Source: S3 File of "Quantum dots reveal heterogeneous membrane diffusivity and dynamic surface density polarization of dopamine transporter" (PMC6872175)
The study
The authors tag dopamine transporter (DAT) molecules on living cultured cells with single quantum dots (Qdots) and track them by spinning disk confocal microscopy, to study their movement and distribution in the plasma membrane.

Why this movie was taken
It is one of several recordings of wildtype DAT in live N2A (mouse neuroblastoma) cells. Free GFP, not fused to DAT, is coexpressed to outline the cells (apparently the grey image, which may be a still). Surface DAT is labelled with a biotinylated cocaine analogue (IDT444), then streptavidin Qdots emitting at 605 nm (apparently the yellow dots). Qdots blink; isolated ones stuck to the coverslip serve as reference markers. Focus is at the cell-coverslip interface. Single panel, scale bar 10 µm. The caption gives one frame per 10 s for 30 min, but the file has 400 frames and the text appears to cite S3 File as a 60 s, 10 Hz recording, so the timing is uncertain. No clock is printed.

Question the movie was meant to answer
Where on the cell surface are the tagged transporters found, and how do they move during the recording?

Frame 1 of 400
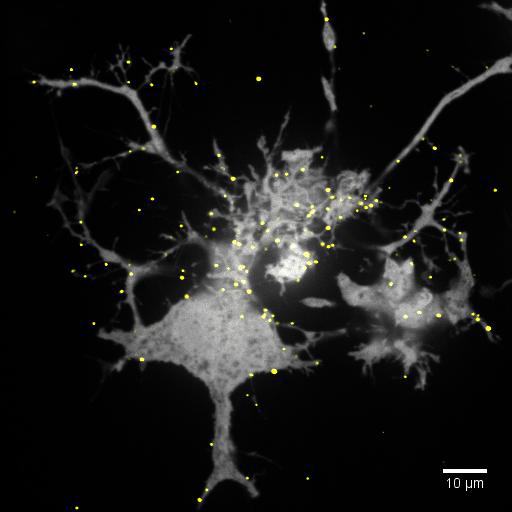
These N2A neuroblastoma cells express the dopamine transporter (DAT), a twelve-pass membrane protein that uses the sodium gradient, with chloride, to carry dopamine back into the cell. Its lateral movement helps determine where uptake can occur. Free GFP fills the cytosol and shows a broad cell body giving rise to long branching processes, fine filopodia-like twigs and a convoluted, ruffle-like region; the dark spots in the soma are probably organelles that exclude GFP. The cocaine analogue binds DAT from outside, so each cell-associated Qdot should report a transporter that was at the surface when labelled, although later internalization or nonspecific sticking is possible.

At the start, tagged DAT is spread unevenly. Many Qdots sit in the ruffled region, along cell margins and on thin processes, some at or near their tips, while the wide underside of the soma carries few. That could reflect a preference for curved, protruding membrane, which other work has suggested for DAT, but Qdots may also reach the tightly apposed underside poorly, and folded regions pack more membrane into each area. Isolated dots well away from any cell are probably stuck to the glass and serve as references. The coming frames test whether cell-bound transporters diffuse freely, stay confined or travel with moving protrusions; one frame cannot tell.

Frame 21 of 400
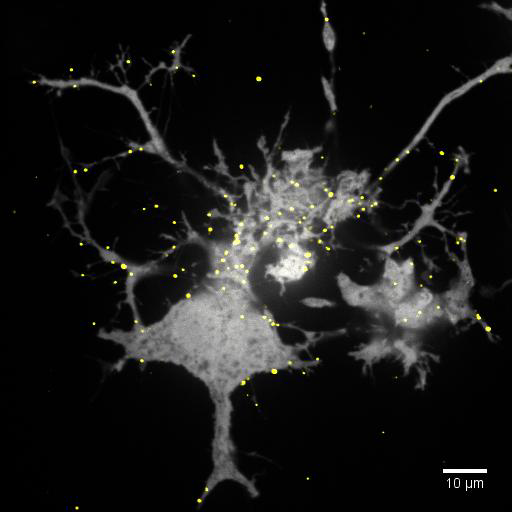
Tagged DAT is redistributing locally within the plasma membrane, and its mobility differs from place to place. Qdots in the ruffled region and along thin processes are rearranged, while others at a few process tips and on the soma edge hardly move, as still as those stuck to bare glass. Stage drift therefore cannot explain the movement. This fits a mixture of lateral diffusion and confinement, perhaps by tight curvature, the cortical actin mesh or binding partners, though a bound Qdot could also be held by the coverslip. Dots that vanish, such as those on the lower process, may have blinked or left focus, so they do not show internalization.

The overall bias holds: the soma underside stays sparse. Some Qdots seemingly off the cell also shift by a micron or two, so not all are glass markers; some probably ride filopodia too thin for GFP to reveal. The unchanged GFP outline looks like a still, so it cannot show whether protrusions carry DAT.

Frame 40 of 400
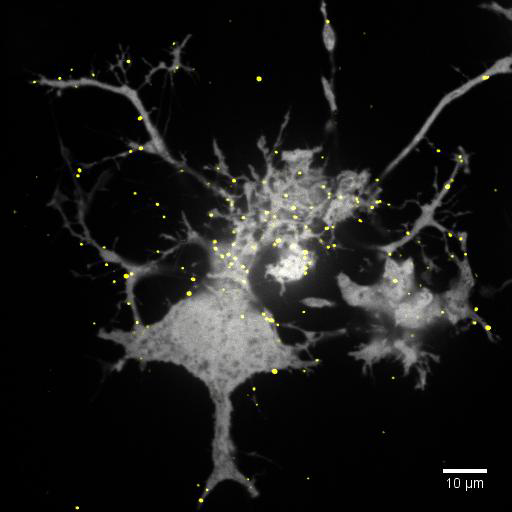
Tagged DAT keeps exploring its local membrane without evening out over the cell. In the folded neck between the ruffled region and soma, a tight group of Qdots has loosened and rearranged over a few microns, yet none is seen spreading onto the broad soma underside. The group at the soma's upper margin also shuffles while staying at that edge, and Qdots at the lower soma edge and on some process tips remain fixed. Transporters thus appear mobile within a region but rarely cross into flat basal membrane, consistent with retention by curved or folded membrane, though poor Qdot access beneath the soma remains possible.

In the gap left of the neck, one Qdot shifts about 4 µm toward the cell in mostly same-direction steps. It probably follows a very thin process, by diffusion along it or by its retraction; the static GFP outline cannot separate these. Qdots appearing or vanishing along the long processes could be moving or blinking, so they do not establish net transport.

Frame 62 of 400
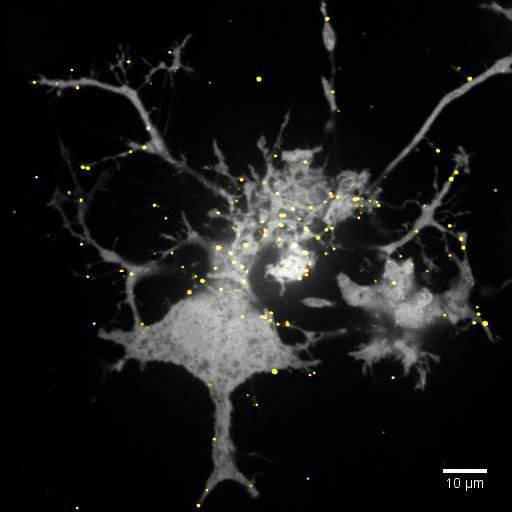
Tagged DAT is moving mainly along the membrane of thin processes, and at least some of it moves to and fro, which favours tethered or one-dimensional diffusion over steady transport. On the fine left-hand process, two neighbouring Qdots draw apart to about 2.5 µm, then end about 1 µm apart. In the gap left of the neck, a Qdot steps toward the cell, back and in again, while its neighbour barely moves. If it is the one followed earlier, this weakens simple filopodial retraction as the explanation.

Probable single Qdots also slide about 3 µm bodyward along the upper-left and far-right processes, the first mostly early before nearly pausing. Two such paths are too few to establish directed flow, and uncertain timing rules out a diffusion rate.

The soma's upper margin still exchanges Qdots along its edge, while a lone Qdot on the underside stays fixed. The sparse underside persists, so retention at edges and poor Qdot access both remain possible.

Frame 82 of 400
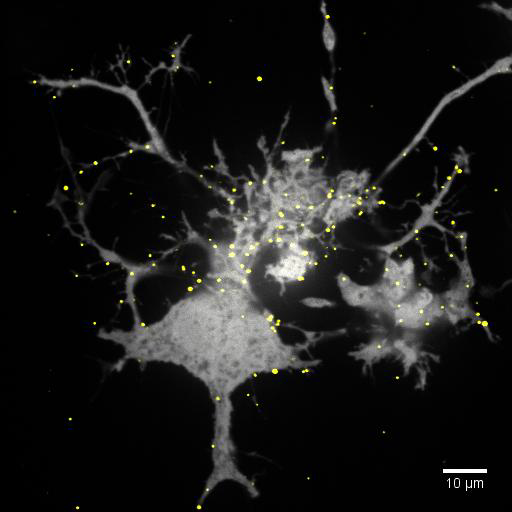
Tagged DAT still ranges widely along thin protrusions while remaining locally held near the soma. Beyond the soma's lower-left corner, what appears to be one Qdot moves outward about 6 µm, mostly in one direction. Its path lies outside the GFP outline, so it probably follows an unseen filopodium, by diffusion or outgrowth, although a loosely attached Qdot is possible. Together with the earlier bodyward paths, this argues against one common flow toward the body. The neighbouring pair on the fine left process ends nearly 4 µm apart, if identities held.

Confinement is clearest in the gap left of the neck, where four Qdots keep nearly the same arrangement, shifting only about a micron or two. At the soma's upper margin, Qdots bunch briefly and then spread along the edge again, suggesting a reversible meeting in retentive membrane rather than stable clustering.

More Qdots now appear over the lobed region right of the soma, through arrival, unblinking or refocusing. The soma underside remains sparse.

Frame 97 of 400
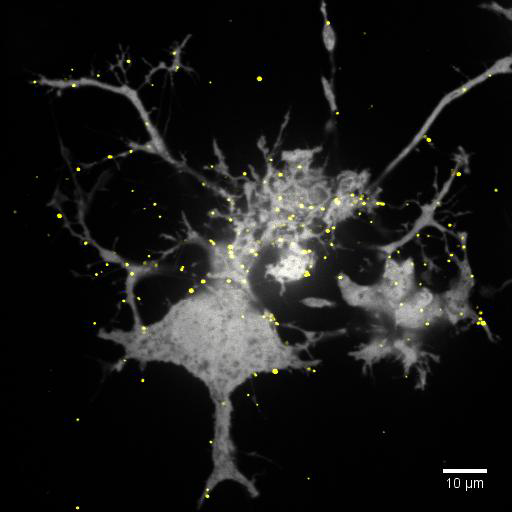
Tagged DAT is mostly wandering back and forth along thin membrane, as expected of diffusion in a narrow, nearly one-dimensional process rather than motor-driven or steady transport. The clearest example is a bright Qdot on or beside the faint looping process at the far left: it moves about 4 µm bodyward, slips back about 2 µm, then advances again, for a net shift near 6 µm. Such a reversal also argues against a steadily retracting protrusion. On the nearby fine process, the outer Qdot of the followed pair barely moves while the inner one ends nearly 8 µm away, if it is the same particle, since it disappears briefly.

A Qdot beyond the soma's lower-left corner, probably the one that moved outward earlier, now shuffles back about 2 µm, making filopodial outgrowth less likely there. In the gap beside the neck, three Qdots still hold their arrangement. They are probably tethered to membrane rather than all stuck to glass, because the brightest has crept about 1.5 µm neckward since the start while Qdots on bare glass kept their places. The upper-margin group bunches again without visibly invading the soma underside.

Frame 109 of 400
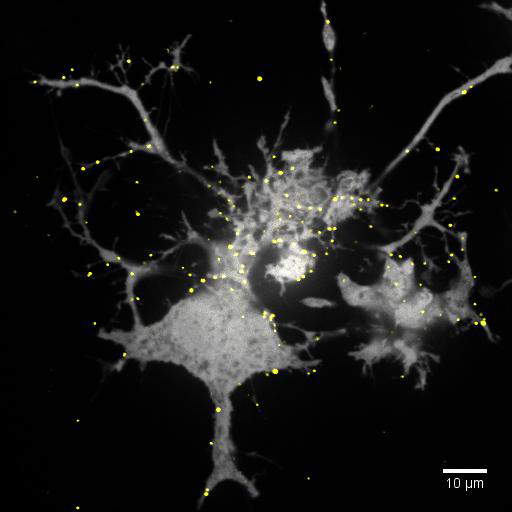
Tagged DAT keeps reversing direction along thin membrane, strengthening the case for diffusion over steady transport. On the fine left process, the inner Qdot of the pair first edges bodyward, then returns about 4 µm outward, cutting the gap from nearly 8 to under 4 µm while its partner barely moves. The bright Qdot on the far-left loop also shifts about 4 µm, in uneven steps that include backsteps, away from the soma. Not every path reverses: on the loop's other limb, what is probably one dimmer Qdot travels 8–9 µm away from the soma, nearly all one way. One-dimensional diffusion can give such a run by chance, but a brief directed movement is not excluded.

In the gap beside the neck, the two bright Qdots keep their places while a smaller one slides about 2 µm toward them, so retention there persists. Farther out, in the open gap between the two left-hand processes, Qdots are looser: one probably moves about 4 µm away from the neck, its upper neighbour shifts about 2 µm, and a third fades, perhaps by blinking. Both sets lie outside the GFP outline, probably on unseen filopodia.

The upper-margin group stays strung along the soma edge, and the underside remains sparse.

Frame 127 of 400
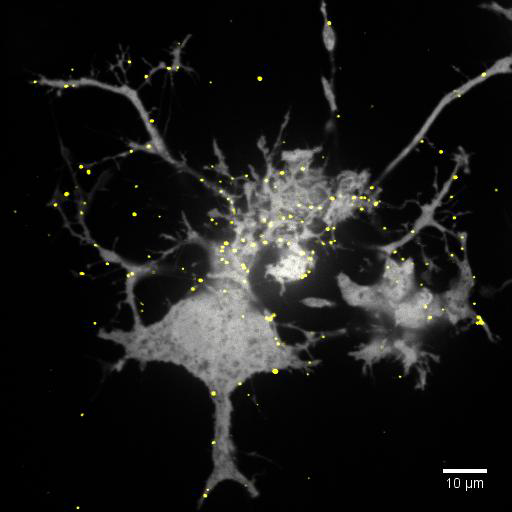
Tagged DAT alternates between pausing and roaming, so confinement here looks temporary. On the process below the soma, a bright Qdot barely moves for most of the interval, then late on slides about 4 µm bodyward to the junction with the soma, keeping to the edge. On the far-right process, one Qdot probably travels a similar distance outward, opposite to the earlier bodyward path, again favouring diffusion over common flow.

The pair on the fine left process closes from nearly 4 µm to about 1 µm, then separates to 2–3 µm. Meeting without staying together argues against lasting binding between these two, although it does not exclude DAT oligomers elsewhere.

In the open gap, the Qdot that had faded shines again within about a micron of where it dimmed, some 5 µm neckward of the bright one, so it had most likely blinked rather than left. Several Qdots form a loose group at the neck's left side, but blinking obscures their origins. The soma underside stays sparse.

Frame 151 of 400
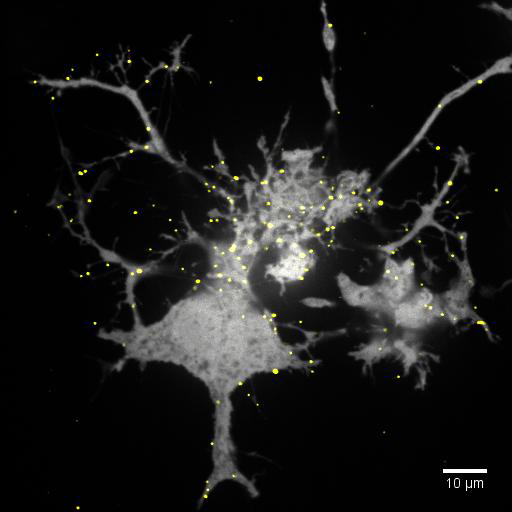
Tagged DAT seems to be held at certain membrane sites while transporters nearby keep roaming, so its mobility is set locally. At the branch point of the left process, where a dimmer Qdot has sat since the start, a bright one appears early and then stays within about a micron. Two others at the base of the neck keep their spacing near 2 µm throughout, although one dims. High curvature, cortical actin or a binding partner could hold them; contact with the glass could do so too.

By contrast, the pair on the fine left process swings between roughly 1 and 3 µm apart and ends close together again, so meetings there remain transient. The loose neck group rearranges, and the soma's upper-margin bunch again spreads along its edge. On the far-left loop, dimming and crossing dots break the bright Qdot's track.

Where the thin process joins the soma's left arm, a Qdot moves 2–3 µm from the junction along the arm's edge before fading. Tagged DAT can therefore probably pass from a process base onto the soma margin. Another on the arm has no visible source. The broad underside remains sparse.

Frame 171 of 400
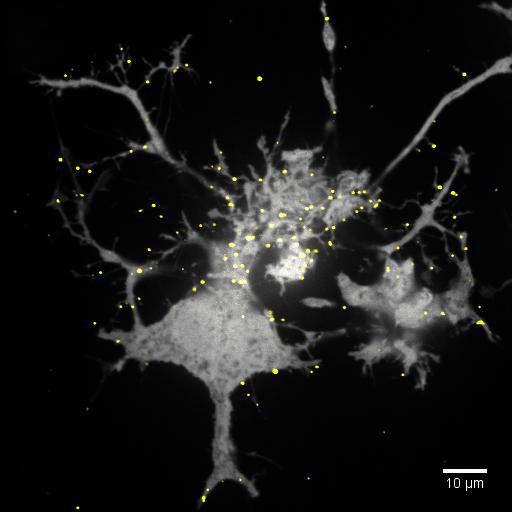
Tagged DAT can switch from roaming to being held within a single stretch of thin membrane. On the fine left process, the pair first opens from about 1 to 3 µm; then one Qdot settles about a third of the way through the interval and stays within about 0.3 µm. Its partner keeps roaming, coming within 1 µm and leaving again to nearly 3 µm. Since the partner passes so close without stopping, the hold is very local, by a binding partner, the actin cortex or contact with the glass.

In the open gap farther out, one bright spot shifts about 2 µm neckward, elongates and resolves into two Qdots ending about 3 µm apart. They had probably overlapped on an unseen filopodium.

Membrane junctions do not seem to block passage. On the far-right process, a Qdot probably moves about 4 µm from the shaft onto a side twig. Beside the short process above the soma's left arm, another slides about 3 µm somaward, then stalls.

The branch-point Qdot stays fixed, whereas the bright one at the neck base creeps about 1 µm, so it is probably loosely held rather than glass-bound. A previously still Qdot at the upper-left process tip vanishes in place, most likely by blinking. The soma underside remains sparse.

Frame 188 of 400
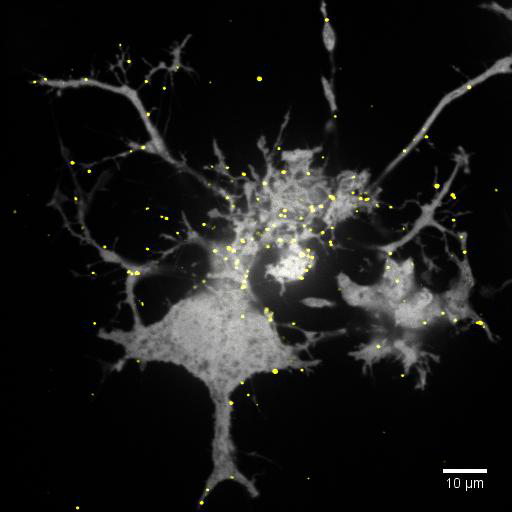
Tagged DAT is still being held and then released, and even its most stable site may now be loosening. At the left branch point, the bright spot stays within about a micron for most of the interval, then ends as a short row of two or three Qdots spanning about 2 µm. Either the supposedly single fixed Qdot was several overlapping ones, or others arrived or unblinked there.

At the neck base, the bright Qdot that had been creeping makes wider excursions, reaches the neck's edge just over a micron away and is then lost, by release or blinking, while its companion dims. Other Qdots now string along the neck's edge.

In the open gap farther out, the bright Qdot shifts about 4 µm neckward with a backstep, ending about 1 µm from a neighbour that barely moves; the third jumps nearly 4 µm, then slides partly back. Such reversals again fit diffusion along unseen filopodia. On the fine left process, the held Qdot does not move while its partner ranges about 3–5 µm away, so retention acts on one spot rather than on the whole process. A Qdot again marks the upper-left process tip, supporting blinking as the reason the earlier one vanished. The soma underside remains sparse.

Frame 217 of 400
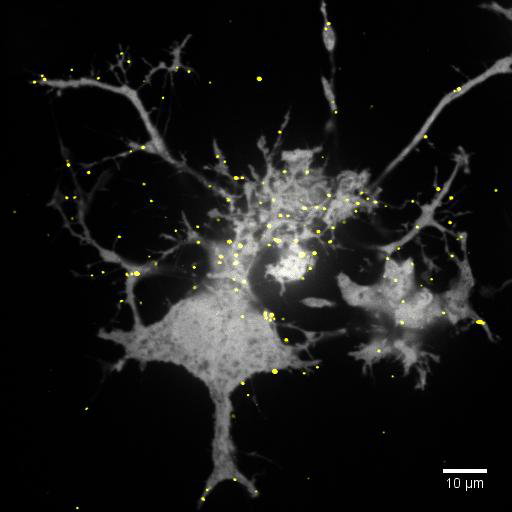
Tagged DAT is exchanging at a membrane site that keeps its population, as expected if the site slows transporters without binding them permanently. At the soma's upper margin, a Qdot on the adjoining process drifts about 2 µm toward the tight group and may join it. Midway, another seems to leave along the soma edge, then nearly pauses about 6–7 µm from the group. The group ends fuller, with several resolvable spots; unblinking could contribute. The route again follows the margin, and the underside stays sparse.

At the left branch point, the row of Qdots merges into one bright spot and then opens again. My suggestion that this site was loosening now looks premature: several Qdots probably jostle within one confining patch.

On the fine left process, the held Qdot still stays within about half a micron, while its partner closes to about 2 µm and then withdraws to nearly 5 µm. Two Qdots on the far-right process come within about 1 µm. Beyond the soma's lower-left corner, one Qdot moves outward about 3 µm, mostly late. In the open gap the earlier arrangement is lost, so identities there cannot be followed.

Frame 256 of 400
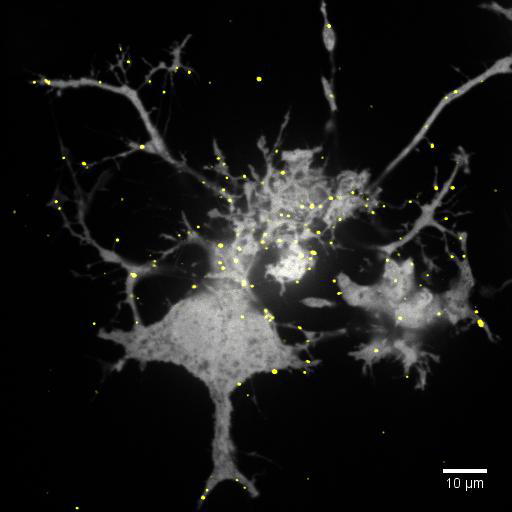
Tagged DAT is passing between the soma's margin and its protrusions, showing that edge retention is temporary. The Qdot that had nearly paused along the soma edge first jitters there, sometimes blurred as if moving during exposure, then probably moves about 4–5 µm outward onto the fine side processes. The upper-margin group keeps rearranging but does not disperse, so that patch still retains several transporters. At the left branch point, the row collapses into one compact spot, supporting jostling in a confining patch.

On the fine left process, the long-held Qdot dims and is lost early in the interval, by release or blinking. Roaming Qdots then pass within about a micron of its site, and one on the crossing thread ends nearly 5 µm away. Beyond the soma's lower-left corner, the Qdot that last moved outward disappears and later reappears, ending about 4 µm bodyward if it is the same one. In the open gap left of the neck, one Qdot probably drifts about 6 µm away with a backstep; another resolves into two that overlap again before fading, probably by blinking.

The soma underside remains sparse.

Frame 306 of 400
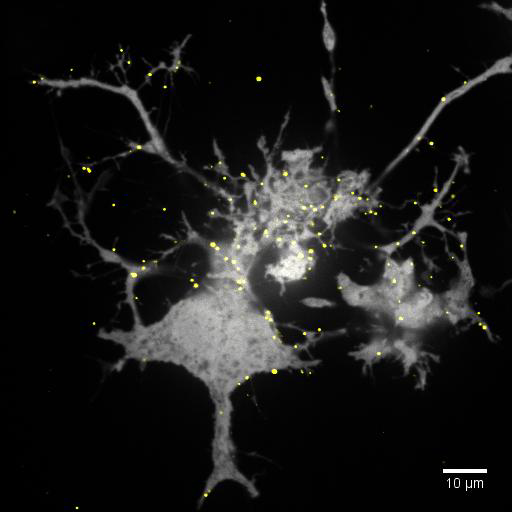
Tagged DAT is spilling from its upper-margin patch along the soma edge, so this patch, like the others, holds transporters only loosely. One or more Qdots leave the group early and line up along the margin. By mid-interval, two or three sit about 5 µm away, and a blurred spot then persists there, suggesting movement within each exposure. Several remain in the original group, while Qdots on the adjoining side processes may include some that left.

At the neck, a loose cluster becomes an oblique file about 12 µm long, from the left arm's junction to the neck base. A membrane fold or ridge probably guides this spread, although unblinking may add members.

On the fine left process, one Qdot runs 4–5 µm bodyward and returns, ending about 1 µm from a neighbour that has hardly moved, so roaming and held transporters again share one process. The left branch-point cluster stays put. The lone Qdot on the soma underside never moves before disappearing past midway, probably by blinking or loss of its label; none visibly replaces it.

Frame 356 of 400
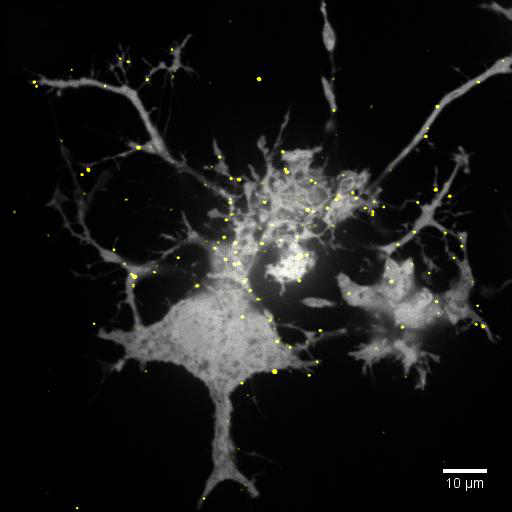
Tagged DAT is escaping its upper-margin patch faster than it is replaced, so this site slows transporters but does not anchor them. The tight group persists briefly, then by about a third of the interval opens into a string along the soma edge, and only a few scattered Qdots remain near its original position. This goes beyond the earlier bunching and spreading, although blinking may exaggerate the thinning. The large spot on the lower soma edge never moves, so drift is not responsible.

At the neck base, Qdots last seen close together extend late into a file reaching about 5 µm along the neck edge toward the soma margin. A continuous edge probably offers a route between the two regions, but none is seen completing it.

A Qdot appears on the soma underside and then stays still, apparently where the earlier one vanished, which supports blinking rather than label loss. The left branch-point cluster opens into a row and largely re-forms, still confined. On the fine left process, Qdots separate and approach again.

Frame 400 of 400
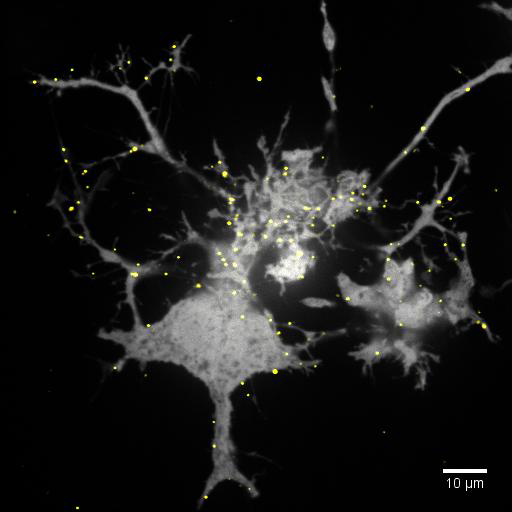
Tagged DAT can pass along a process from one membrane region to another, yet on reaching the soma it still keeps to the edge. A Qdot just below the left branch point moves fast at first, about 8 µm down the connecting process and partly beside it, nearly to the soma. It then goes dark for over a third of the interval. A Qdot reappears about a micron back up the process and advances onto the soma corner, roughly 10 µm from the start if it is the same one; the long gap leaves that uncertain. If it left the branch-point cluster, that patch is leaky too, though most of the cluster stays.

The file at the neck base bunches, then mostly withdraws or fades, without visibly supplying the soma margin. The upper-margin patch does not refill. In the open gap left of the neck, a Qdot moves about 5 µm away from the neck, then partly returns.

By the end, DAT remains concentrated on edges, folds and thin processes, with the soma underside nearly empty except for its fixed Qdot. Diffusion with transient retention fits best; poor Qdot access underneath remains untested.

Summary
DAT returns dopamine to the cell, so its lateral position helps set where uptake can occur. Here, Qdot-tagged DAT explores the N2A surface by reversible movement, probably diffusion, interrupted by temporary retention. I give frame numbers because no clock is shown. The recording is nevertheless slow: a companion 10 Hz recording of this same cell shows steps about one third as long, whereas these match a 0.1 Hz neurite recording. Frames are therefore probably seconds apart, not 0.1 s; at 10 s, 400 frames would be about 67 min, not 30.

From frame 1, tagged DAT lies mostly on folds, edges and thin processes. By frame 21 some transporters move while others stay as still as glass-bound Qdots. Through frames 62–127, transporters on thin processes travel several microns, pause and mostly reverse, which argues against one common transport stream. From about frame 157 one roaming Qdot on the fine left process becomes held in place until about 225, while its partner keeps moving.

Two sites gather several Qdots. The soma's upper-margin patch exchanges members and is full at frame 217, spills along the edge by 306, and is thinned by 356 without refilling by 400. The left branch point holds one Qdot from the start, gains more from about 137 and mostly keeps them. Late on, one Qdot possibly travels 10 µm from just below it to the soma corner.

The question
The movie answers this partly. Location is fairly clear: tagged DAT occupies the ruffled region, margins and thin processes throughout. The broad soma underside makes up about a tenth of the GFP-outlined area, yet its only detected Qdot is one stationary, blinking spot, which is under 1% of the Qdots on the cell. The cause is not settled. Other work finds DAT enriched in filopodia and cell edges and links this to its outward-facing shape [PMC5511133]. Cocaine-like ligands favour that shape, so the label itself might add to the bias. Qdots may also reach the underside poorly, and folds hold more membrane per area.

Movement is mixed: reversible along processes (62–127), locally held (neck base to about 185, fine left process 157–225, branch point), and loosely retained at the margin (217–356). Successive steps of mobile Qdots tend to oppose each other, as in confined diffusion, although mistaken links in crowded regions would add to this. Seconds between frames plus blinking make many identities uncertain, the still GFP image hides protrusion motion, and uncertain timing prevents diffusion rates. Visible Qdots fall from about 145 to 115 per frame after frame 150; loss of label, blinking, refocusing and internalization cannot be told apart.

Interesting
1. Retention acts on single spots: one Qdot is held while another roams past it on the same fine process (157–225), and the margin patch holds several, then leaks (217–400). These may be weak traps made by curvature, cortical actin or binding partners. I am fairly sure of transient retention at the margin, but not of its cause. Tracking DAT beside an inert membrane protein, with actin and membrane labels and actin disruption, would separate these.

2. A bright Qdot at the neck base creeps about 3 µm toward the neck over the whole movie, almost steadily, while glass-bound Qdots stay put. This is unlike the back-and-forth motion elsewhere. It may be attached to slowly flowing cortex or a retracting process. Confidence is moderate in the creep and low in the cause. Live actin and membrane imaging, with actin flow blocked, would test it.

3. Qdots beyond the GFP outline move microns and reverse (40–127, in the open gap left of the neck and beyond the soma's lower-left corner), following straight tracks. DAT probably enters filopodia too thin for GFP to show. Confidence is moderate, because loosely attached Qdots or changed protrusions are possible. A live membrane dye with a no-ligand or excess-competitor control would test this.

